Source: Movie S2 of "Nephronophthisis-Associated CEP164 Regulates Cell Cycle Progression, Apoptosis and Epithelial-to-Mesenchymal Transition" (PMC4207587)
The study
The authors use siRNA to reduce CEP164, a centrosomal protein needed for primary cilia and mutated in the kidney disease nephronophthisis, and examine what this does to cultured cells and zebrafish.

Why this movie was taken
It is the knockdown example, to be compared with a control-siRNA movie (Movie S1). Unsynchronized human retinal pigment epithelial (RPE) cells were transfected with a pool of four CEP164 siRNAs; about 7 h later the medium was changed to Leibovitz's with 6% serum for imaging. The cells stably express the FUCCI cell-cycle reporters: mKO2-hCdt1(30/120), red, in G1 and early S phase; mAG-hGem(1/110), green, through S and G2. Both together (yellow/orange) are classed as early S; mitotic cells show neither. Single panel, fluorescence over transmitted light, 10x lens, one image every 15 min for 72 h. The printed clock runs from 00:00 to 003:00:00 (apparently days:hours:minutes). No scale bar.

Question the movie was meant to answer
How do individual cells and their daughters behave and move through the cell cycle over three days after CEP164 siRNA?

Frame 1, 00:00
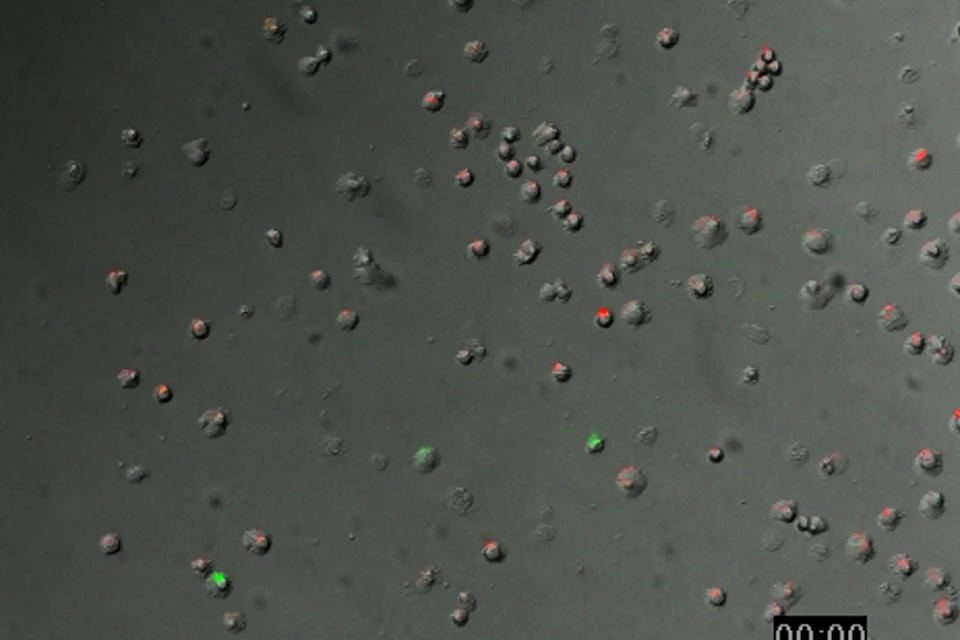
These human RPE cells are at the start of the experiment, loosely attached and mostly outside S/G2. Each normally flattens on the dish, grows, copies its DNA and divides, and FUCCI follows this through timed protein destruction. The Cdt1 fragment builds up in G1 and is degraded once S phase is under way, whereas the geminin fragment persists through S and G2 until APC/C removes it around mitotic exit. CEP164 sits on the distal appendages of the mother centriole, where it helps dock the centriole to the membrane so a cilium can form. The experiment asks whether cells losing it, and their daughters, still cycle and survive normally.

Nearly all cells are round and scattered singly or in small clusters, many with rough, blebby edges. Mitosis does not explain this, since many carry Cdt1 reporter, which mitotic cells lack; recent plating or transfection stress is more likely. Only about three cells clearly show geminin. The control-siRNA culture differs at the same clock time: its cells are already spread and about fifty carry geminin. The two cultures therefore do not start from matched states. Pale, granular bodies without reporter may be dying cells or remnants. About seven hours after transfection existing CEP164 probably persists, so whether siRNA contributes to this rounded, G1-rich start cannot be told.

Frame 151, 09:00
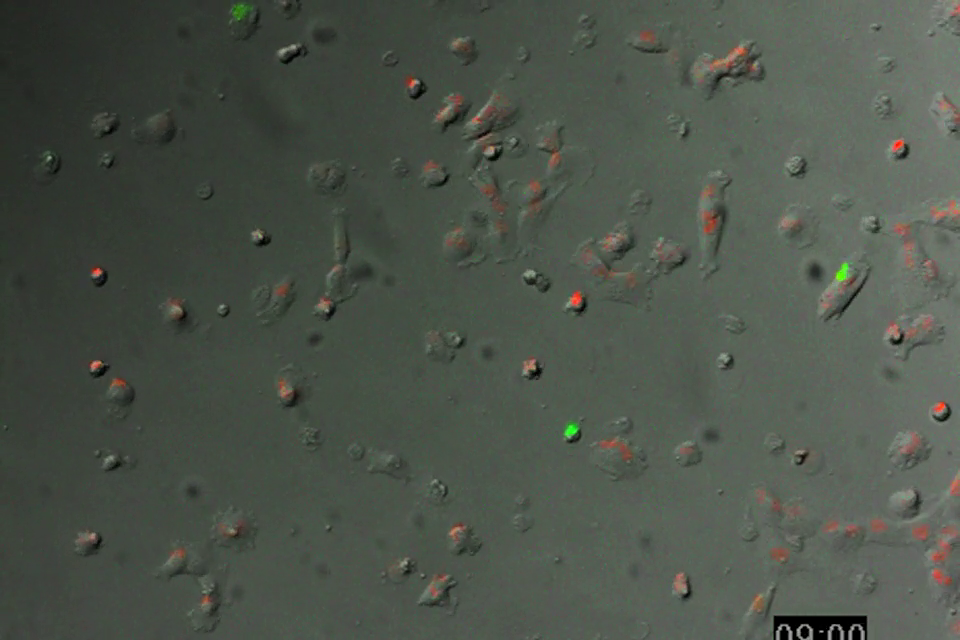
The surviving RPE cells are re-establishing adhesion, a few are starting S phase, and one completes mitosis. Many round cells flatten from about 4-5 h, becoming elongated and making contacts in clusters. This is probably integrin-based attachment with actin-driven protrusion, and it supports reading the initial rounding as plating or transfection stress rather than mitosis.

A geminin-positive cell at lower left, partly spread at 6 h, retracts at 6.25 h into a sphere with reporter throughout, stays round to 6.75 h, and is two round bodies at 7 h. Geminin is almost gone from both by 7.25 h, as APC/C-driven destruction at mitotic exit predicts, and by 9 h they lie flattened and reporter-free among Cdt1-positive neighbours. It carried geminin from the start, so it was already in S/G2 when imaging began.

Most spread cells still carry the Cdt1 reporter, so G1 dominates. One cell on the right has both reporters by 3 h, then mainly geminin by 7.5 h, marking progression into S phase. Some cells never spread, including a small round geminin-positive one, and may be arrested or dying. Early CEP164 loss has not blocked spreading, S-phase entry or this one division, though how much protein remains is unknown.

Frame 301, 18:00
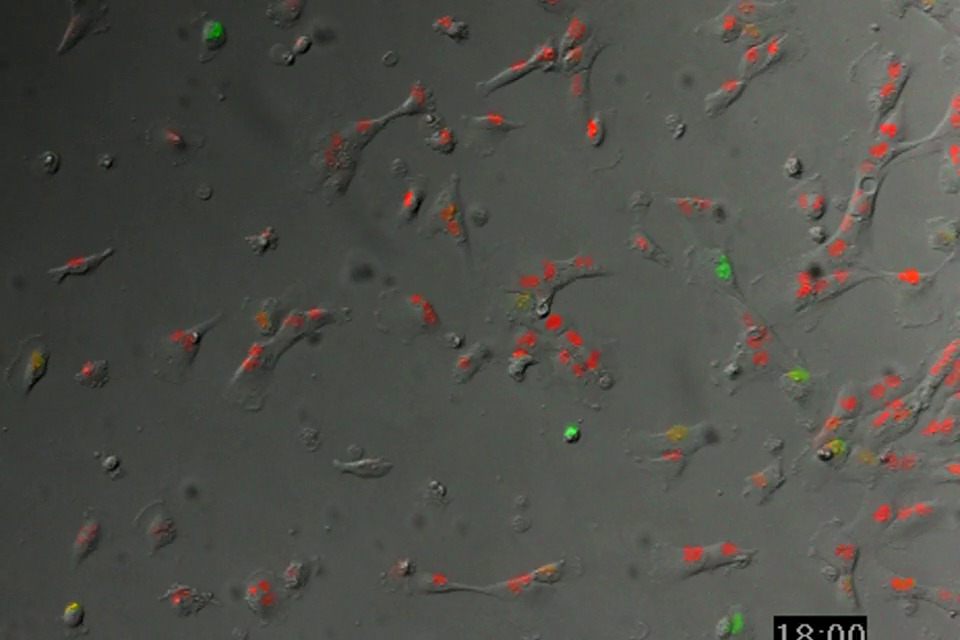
The RPE cells have recovered adhesion, and a first wave is moving from G1 into S phase. Most are now flat, elongated and migrating, often with long trailing processes. Even some late round cells have spread, which strengthens the case that the early rounding was stress. The Cdt1 reporter is brighter in most cells, as expected if it builds up through a long G1, though a shift in image background may contribute.

From about 12-13.5 h, scattered cells carry both reporters, and one at right is mainly geminin-positive by 18 h, as Cdt1 destruction and geminin accumulation predict. The earlier right-hand geminin-positive cell has parted from its Cdt1-positive neighbours, confirming they were separate cells. It stays geminin-positive for over 10 h without dividing, compatible with a normal S/G2.

As the cells flatten, many Cdt1-positive nuclei are seen in close pairs, and by 12-14 h some pairs plainly share one spread body. At 12 h about half the Cdt1-positive nuclei have such a partner, which is absent among those of the control at the same time. These look like binucleate cells formed before imaging or before this replication wave, since almost none has passed through mitosis here.

The small round geminin-positive cell remains immobile, probably arrested or dead. I see no new division, so the fate of the cells now entering S phase is still to be tested.

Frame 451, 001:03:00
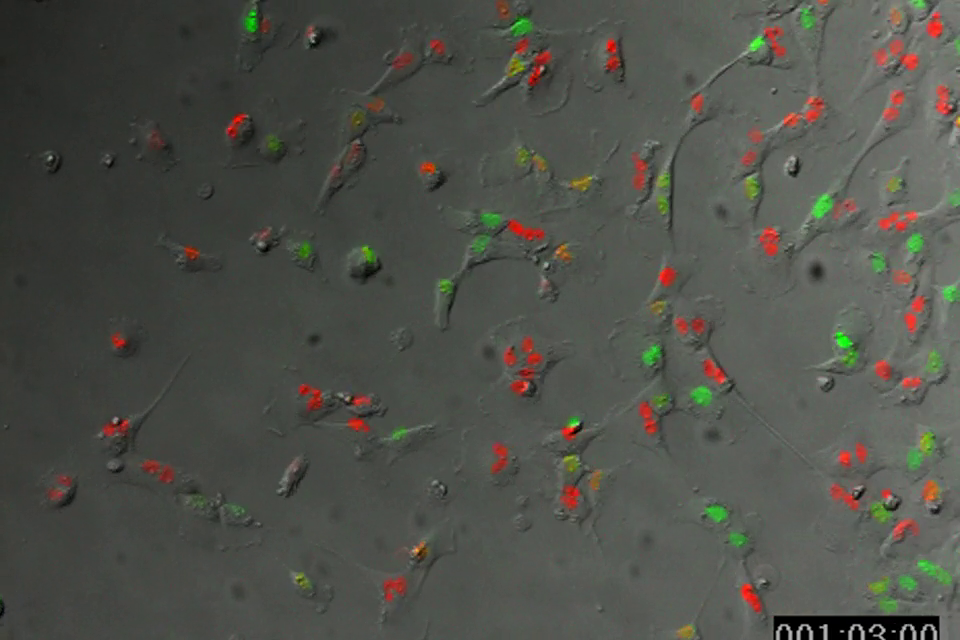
The RPE population is now crossing from G1 into S phase in a broad but loosely synchronised wave. At 18 h only two or so cells were mainly geminin-positive; doubly labelled cells multiply through 21-25 h, and by 27 h about twenty carry mainly geminin and a similar number both reporters, in the crowded right side and in sparser groups. Once replication starts, CRL4-Cdt2 is known to destroy the Cdt1 fragment, while APC/C-Cdh1 inactivation lets geminin build up. The shared timing probably reflects a common recovery of attachment and growth, because the control culture, spread from the start, holds a steady geminin-positive population over the same hours. About fifty nuclei remain Cdt1-positive. The Cdt1 signal dims and recovers field-wide, so its brightness is not a biological measure here.

The cells keep migrating and exchanging contacts. One geminin-positive cell is round at 27 h, perhaps approaching mitosis, perhaps stressed. The earlier immobile round cell keeps its geminin, now touched by a Cdt1-positive neighbour.

I can follow no division in these hours, so CEP164 loss has spared S-phase entry, but whether this cohort completes S/G2 remains open.

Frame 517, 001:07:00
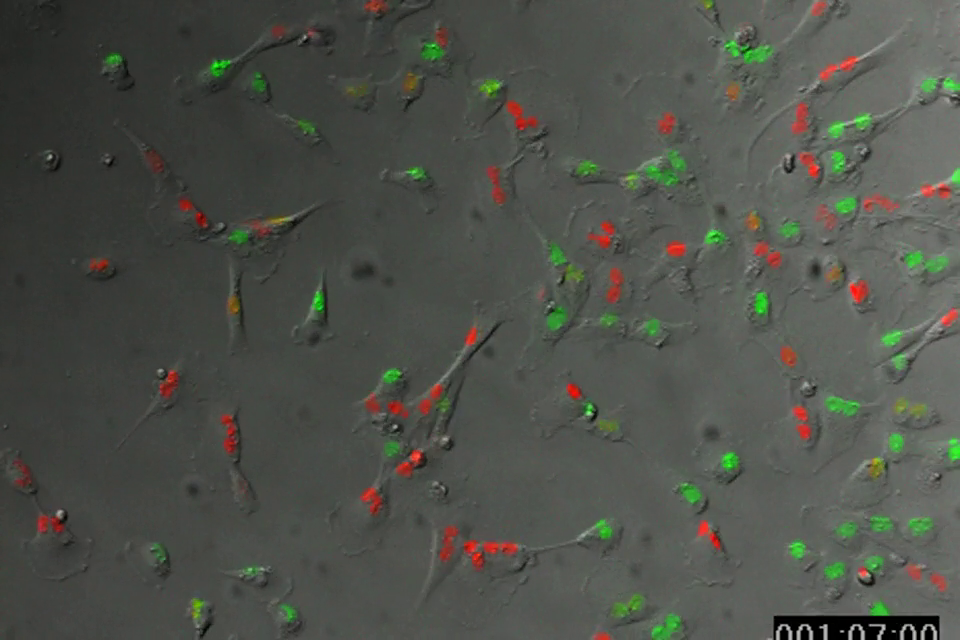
The RPE cells that entered the replication wave are moving deeper into S/G2, and one geminin-positive cell has already divided. On the crowded side, a cell with a long process retracts it at 28.25 h, becomes a smooth geminin-positive sphere by 28.5 h and is two touching round bodies by 28.75 h. Geminin is faint in both and gone by 29 h, as APC/C-driven destruction at mitotic exit predicts. By 30-31 h grey, ruffled, reporter-free cytoplasm beside the neighbouring Cdt1-positive nuclei suggests that the daughters are re-attaching.

Geminin-dominant cells roughly double, from about twenty to more than forty, while doubly labelled cells become fewer, as expected if Cdt1-fragment destruction is nearly complete in this cohort. A large G1 fraction stays behind.

Rounding alone does not mean mitosis: the large rounded geminin-positive cell of 27 h flattens by about 28 h and becomes spindle-shaped by 30 h, still with geminin. It probably lost adhesion temporarily. The small immobile geminin-positive cell stays round as neighbours crawl past.

Near the top, a Cdt1-positive round body lies against a geminin-positive cell from about 28 to 30.5 h and is a granular, nearly reporter-free body at 31 h. Its Cdt1 signal argues against mitosis, so death is more likely. CEP164 siRNA has thus not stopped this cell from passing through mitosis.

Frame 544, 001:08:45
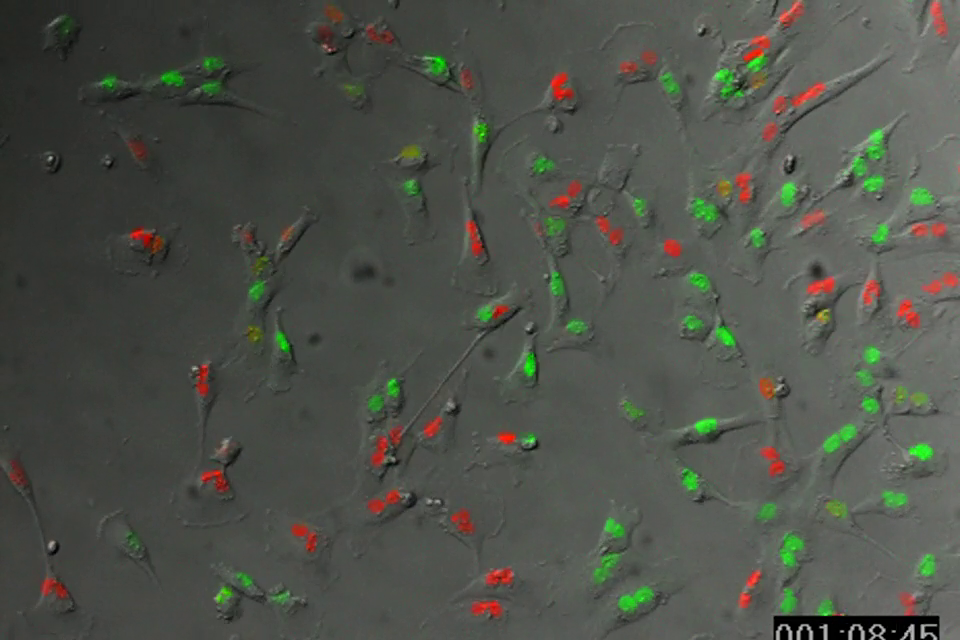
The RPE population stays mostly in S/G2 or G1, with a few cells still entering replication. A spindle-shaped cell on the left and another in the crowded region shift from mainly Cdt1 to more balanced labelling. Both keep the new balance after the field-wide Cdt1 dimming recovers, supporting real Cdt1-fragment destruction with geminin accumulation.

In the crowded region, one geminin-positive cell contracts into a rough, rounded body at about 31.5-32 h, then re-spreads by 32.25 h. It keeps geminin and yields no visible daughters, so a transient actomyosin contraction or loss of adhesion fits better than mitosis. The small round geminin-positive cell is no longer immobile: it shifts together with its Cdt1-positive neighbour, probably towed by it.

Several nuclei travel as closely matched pairs. One dim, doubly labelled pair stays inside a single clear cell outline, and its two nuclei carry the same reporter balance, as shared cytoplasm predicts; this is best read as a binucleate cell in early S phase. Such cells are therefore not all held in G1. I see no new division in these hours.

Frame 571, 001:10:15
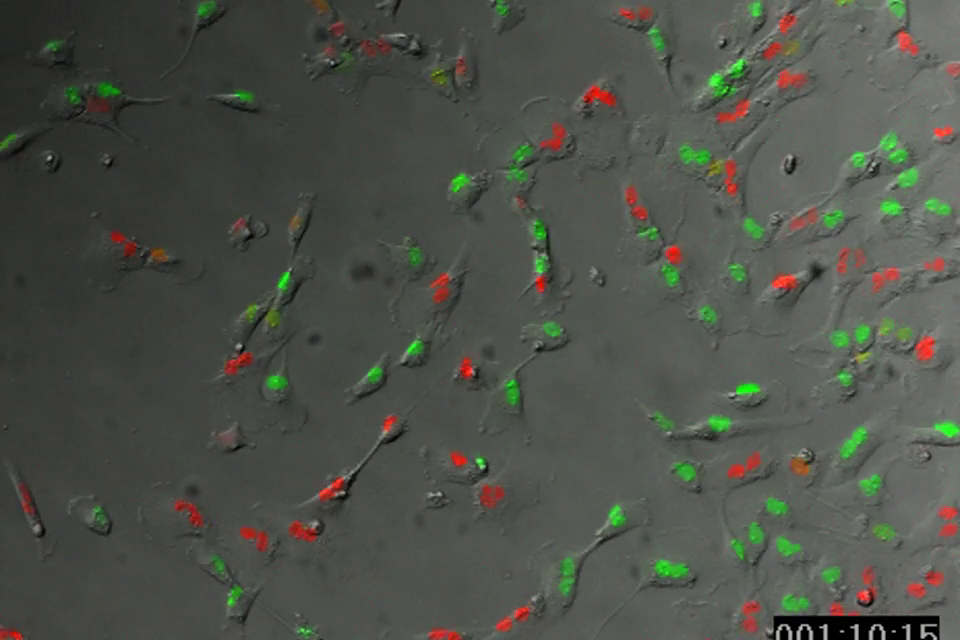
Another geminin-positive RPE cell has completed S/G2 and divided, this time in a sparser area. Near the top, beside a cluster of Cdt1-positive cells, it retracts into a smooth, bright sphere by 33 h and stays round for about half an hour. By 33.75 h it has split into two round bodies with fading geminin; by 34 h these have lost the reporter, leaving small refractile cells. That order fits cortical rounding, chromosome segregation, and APC/C-driven geminin destruction around mitotic exit. In unperturbed human cell lines including RPE, mitosis takes about 45 minutes [PMC5077699], so this one shows no obvious delay. The daughters have not clearly spread or regained Cdt1 signal, so their survival is still open.

This separates true mitosis from rounding without division. A neighbouring geminin-positive cell rounds partly over the same period, then flattens again undivided. CEP164 siRNA has not blocked mitosis in every cell, although how much protein this cell retained is unknown. Most others remain in S/G2 or G1 and keep migrating.

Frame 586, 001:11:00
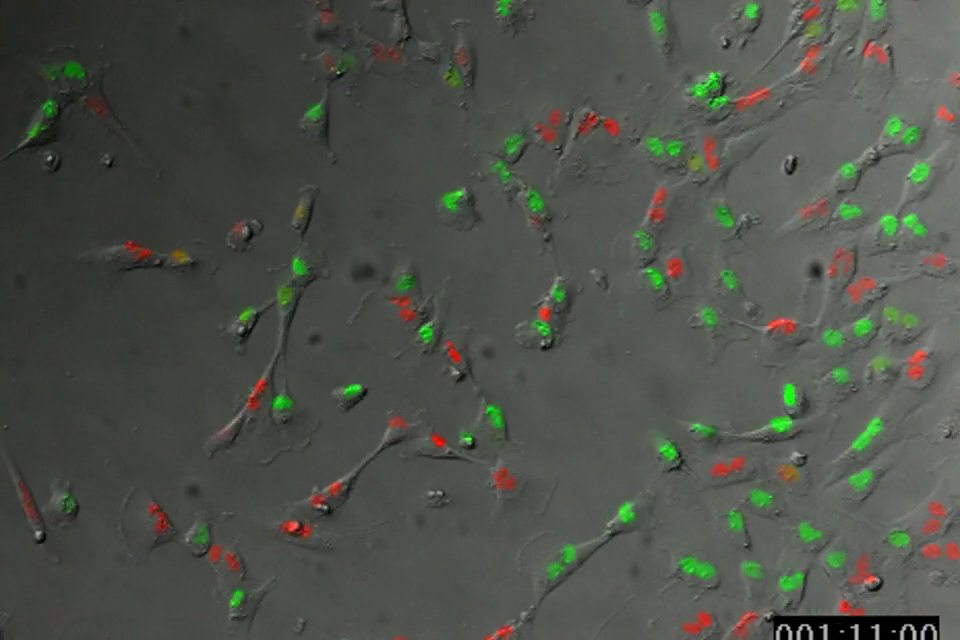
The divided RPE cell's daughters seem to be re-attaching, while most other cells stay in S/G2 or G1. Near the top, the small reporter-free bodies beside the Cdt1-positive cluster look less round and drawn out into grey, elongated cells, as expected when daughters rebuild adhesions after mitosis. Crowding leaves their identity uncertain. They still lack clear Cdt1 signal, which fits early G1, since that reporter needs time to build up.

A few cells are still losing Cdt1 fragment as S phase proceeds: in the crowded lower right, one doubly labelled nucleus becomes mainly geminin-positive by 35 h. Just above, a tailed geminin-positive cell retracts its process and contracts to a compact oval by 34.75 h, against an elongated neighbour. It keeps its geminin and has not split, so mitotic entry and transient loss of adhesion remain equally open.

Cells otherwise keep migrating and linking into chains. Several closely matched nuclei still travel together, making binucleate cells more plausible for some pairs. I see no new division.

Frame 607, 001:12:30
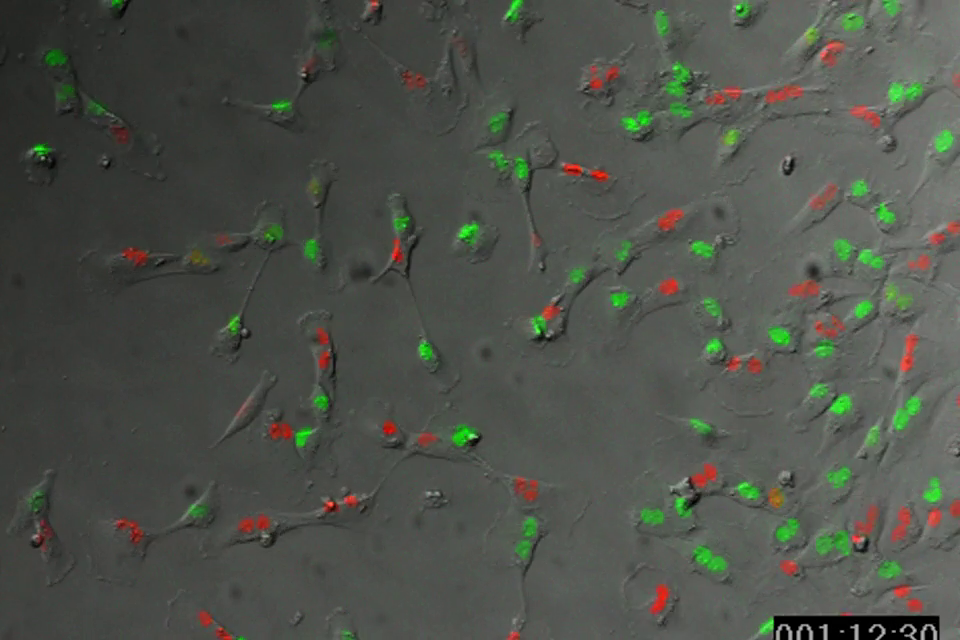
A further RPE cell has completed S/G2 and divided, so division is recurring in the geminin-positive cohort. At the edge of the crowded region, a rough geminin-positive cell rounds into a bright sphere by 35.25 h, stays round at 35.5 h, and is two small round bodies by 35.75 h. Only faint geminin remains in them then, and none is evident by 36 h, consistent with APC/C-driven destruction at mitotic exit. Rounding to separation takes roughly half an hour, much as before, which argues against a prolonged spindle-checkpoint delay in this cell. The daughters become irregular and begin to elongate, but still look contracted at 36.5 h; the Cdt1 signal beside them belongs to an overlapping neighbour.

The compact oval cell left open earlier instead re-spreads and crawls away, still geminin-positive and undivided. Nearby, two Cdt1-positive nuclei share what looks like one broad lamella, strengthening the case for a binucleate cell. Elsewhere cells mainly migrate, remaining in G1 or S/G2.

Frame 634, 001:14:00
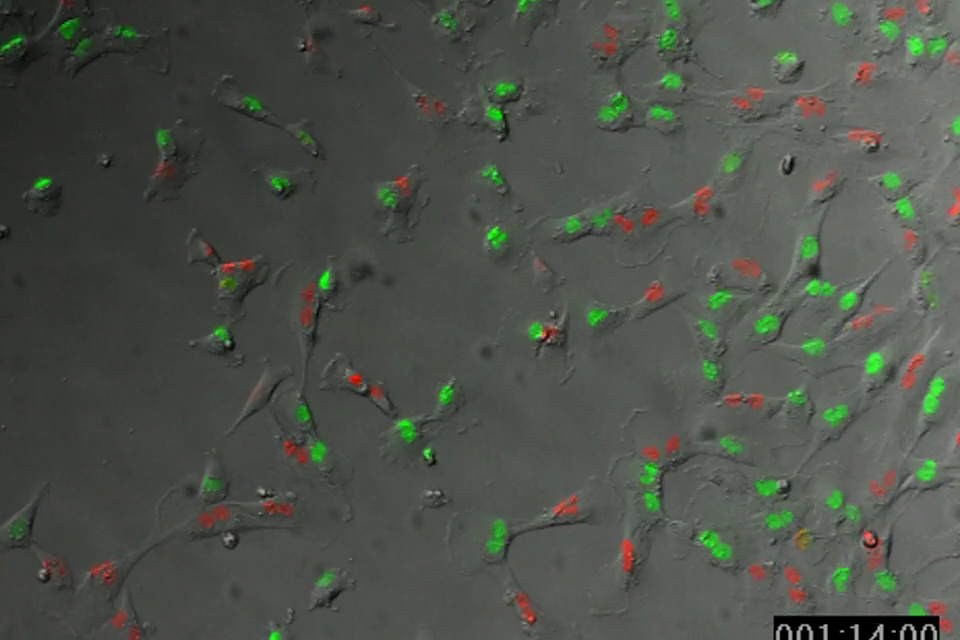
The latest dividing RPE cell's daughters appear to re-attach: the contracted, reporter-free bodies at the edge of the crowded region flatten into thin, extended cytoplasm by about 37-37.25 h. That fits rebuilding of adhesions within roughly 90 minutes of division, although neighbours make their outlines hard to separate. They show no convincing Cdt1 signal yet, as expected in very early G1.

Most other cells remain in G1 or S/G2, and I see no new division. Near the upper edge, what seems to be a doubly labelled cell shifts toward geminin and contracts into a rounded body by 38 h. Having so recently looked early S, it is more likely losing adhesion than entering mitosis.

Matched nuclei stay together while their surroundings rearrange: a Cdt1-positive pair travels with one lamella, and two geminin-positive pairs remain side by side. At 36 h well over half the Cdt1-positive nuclei are closely paired, about three times the number expected by chance, whereas the control shows no such excess. Paired nuclei were already present when cells first spread, so binucleation largely preceded the divisions seen here. Its origin, whether failed cytokinesis or fusion before imaging, is not shown, and an effect of CEP164 loss cannot be assumed.

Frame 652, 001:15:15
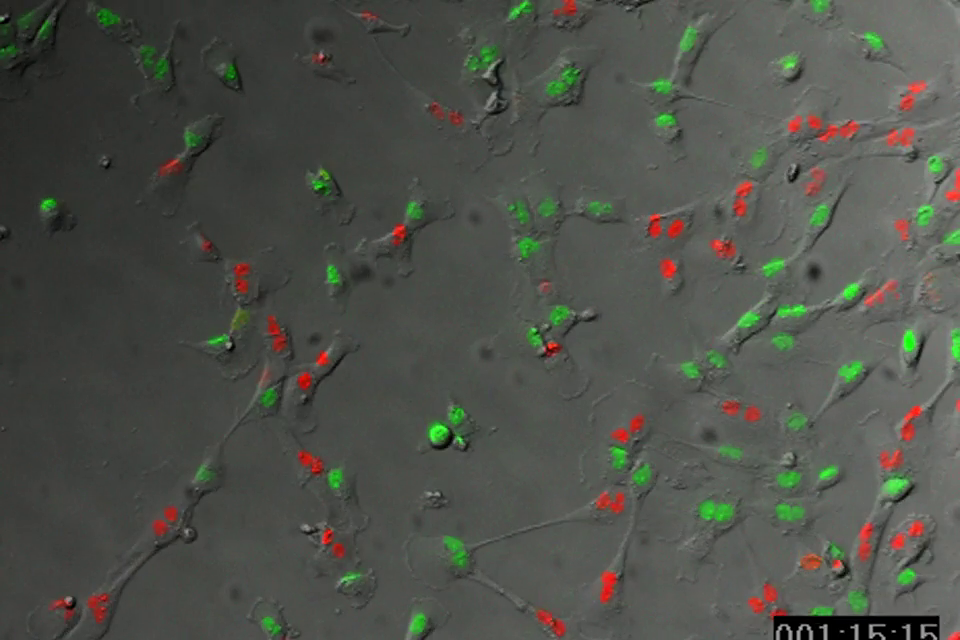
A further RPE cell appears to have completed S/G2 and divided. Near the top, a geminin-positive cell retracts into a smooth, bright sphere by 38.5 h and stays round through 39 h. By 39.25 h, two irregular, reporter-free refractile bodies lie in its place, while neighbouring nuclei keep geminin, pointing to APC/C-driven destruction in this cell alone. Division best explains this, although separation fell between images and death is not strictly excluded. Rounding to exit again takes under an hour, so I see no sign of prolonged mitotic arrest here.

A geminin-positive cell mid-field, next to the small round one, pulls in its processes and is a smooth sphere by 39.25 h, probably entering mitosis. In contrast, the rough rounded cell near the upper edge keeps geminin undivided, still favouring lost adhesion.

On the left, a Cdt1-positive cell contracts around both its nuclei, then re-spreads with both inside one body: stronger evidence for binucleation than nuclei merely travelling together.

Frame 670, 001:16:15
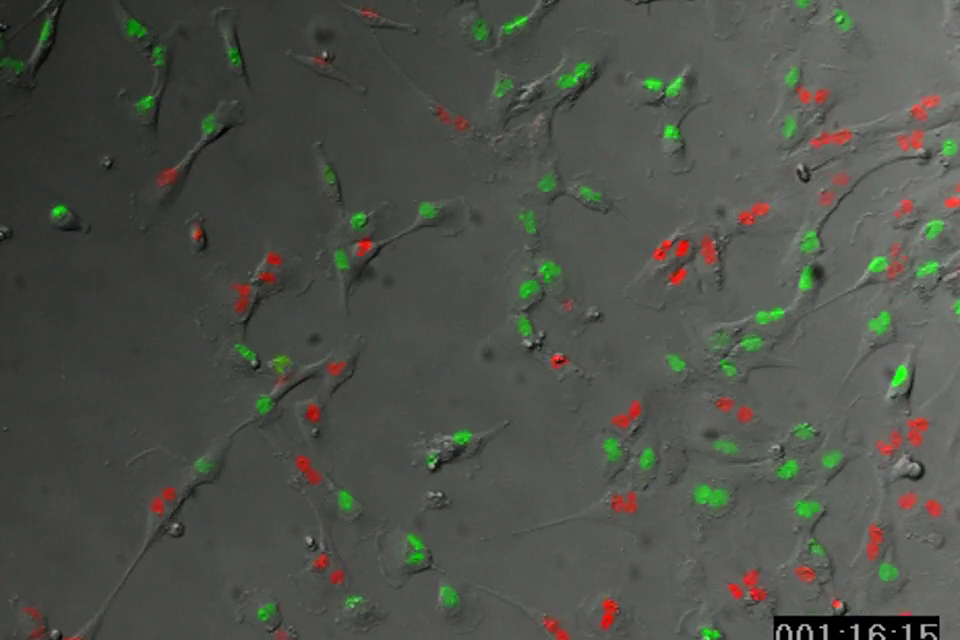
Another RPE cell has now completed S/G2 and divided, at the crowded edge beside several Cdt1-positive nuclei. It contracts at 39.25 h, is a smooth geminin-positive sphere by 39.5-39.75 h, and is two joined, reporter-free round bodies at 40 h. At 40.25 h these turn irregular, probably as the daughters begin to re-attach. Geminin is destroyed within one imaging interval while neighbours keep theirs, fitting APC/C activity at mitotic exit without a prolonged arrest.

The mid-field sphere also appears to have exited mitosis: by 39.75 h its bulk has lost geminin and become a rough, blebbing mass that stretches out by 40.25 h. Distinct daughters cannot be resolved, so death remains possible; the small geminin spot left there belongs to its round neighbour, which was separate before the cell rounded.

The presumed daughters near the top spread into grey, ruffled cytoplasm, favouring survival. The rounded cell near the upper edge re-flattens undivided, still geminin-positive, as temporary loss of adhesion predicts.

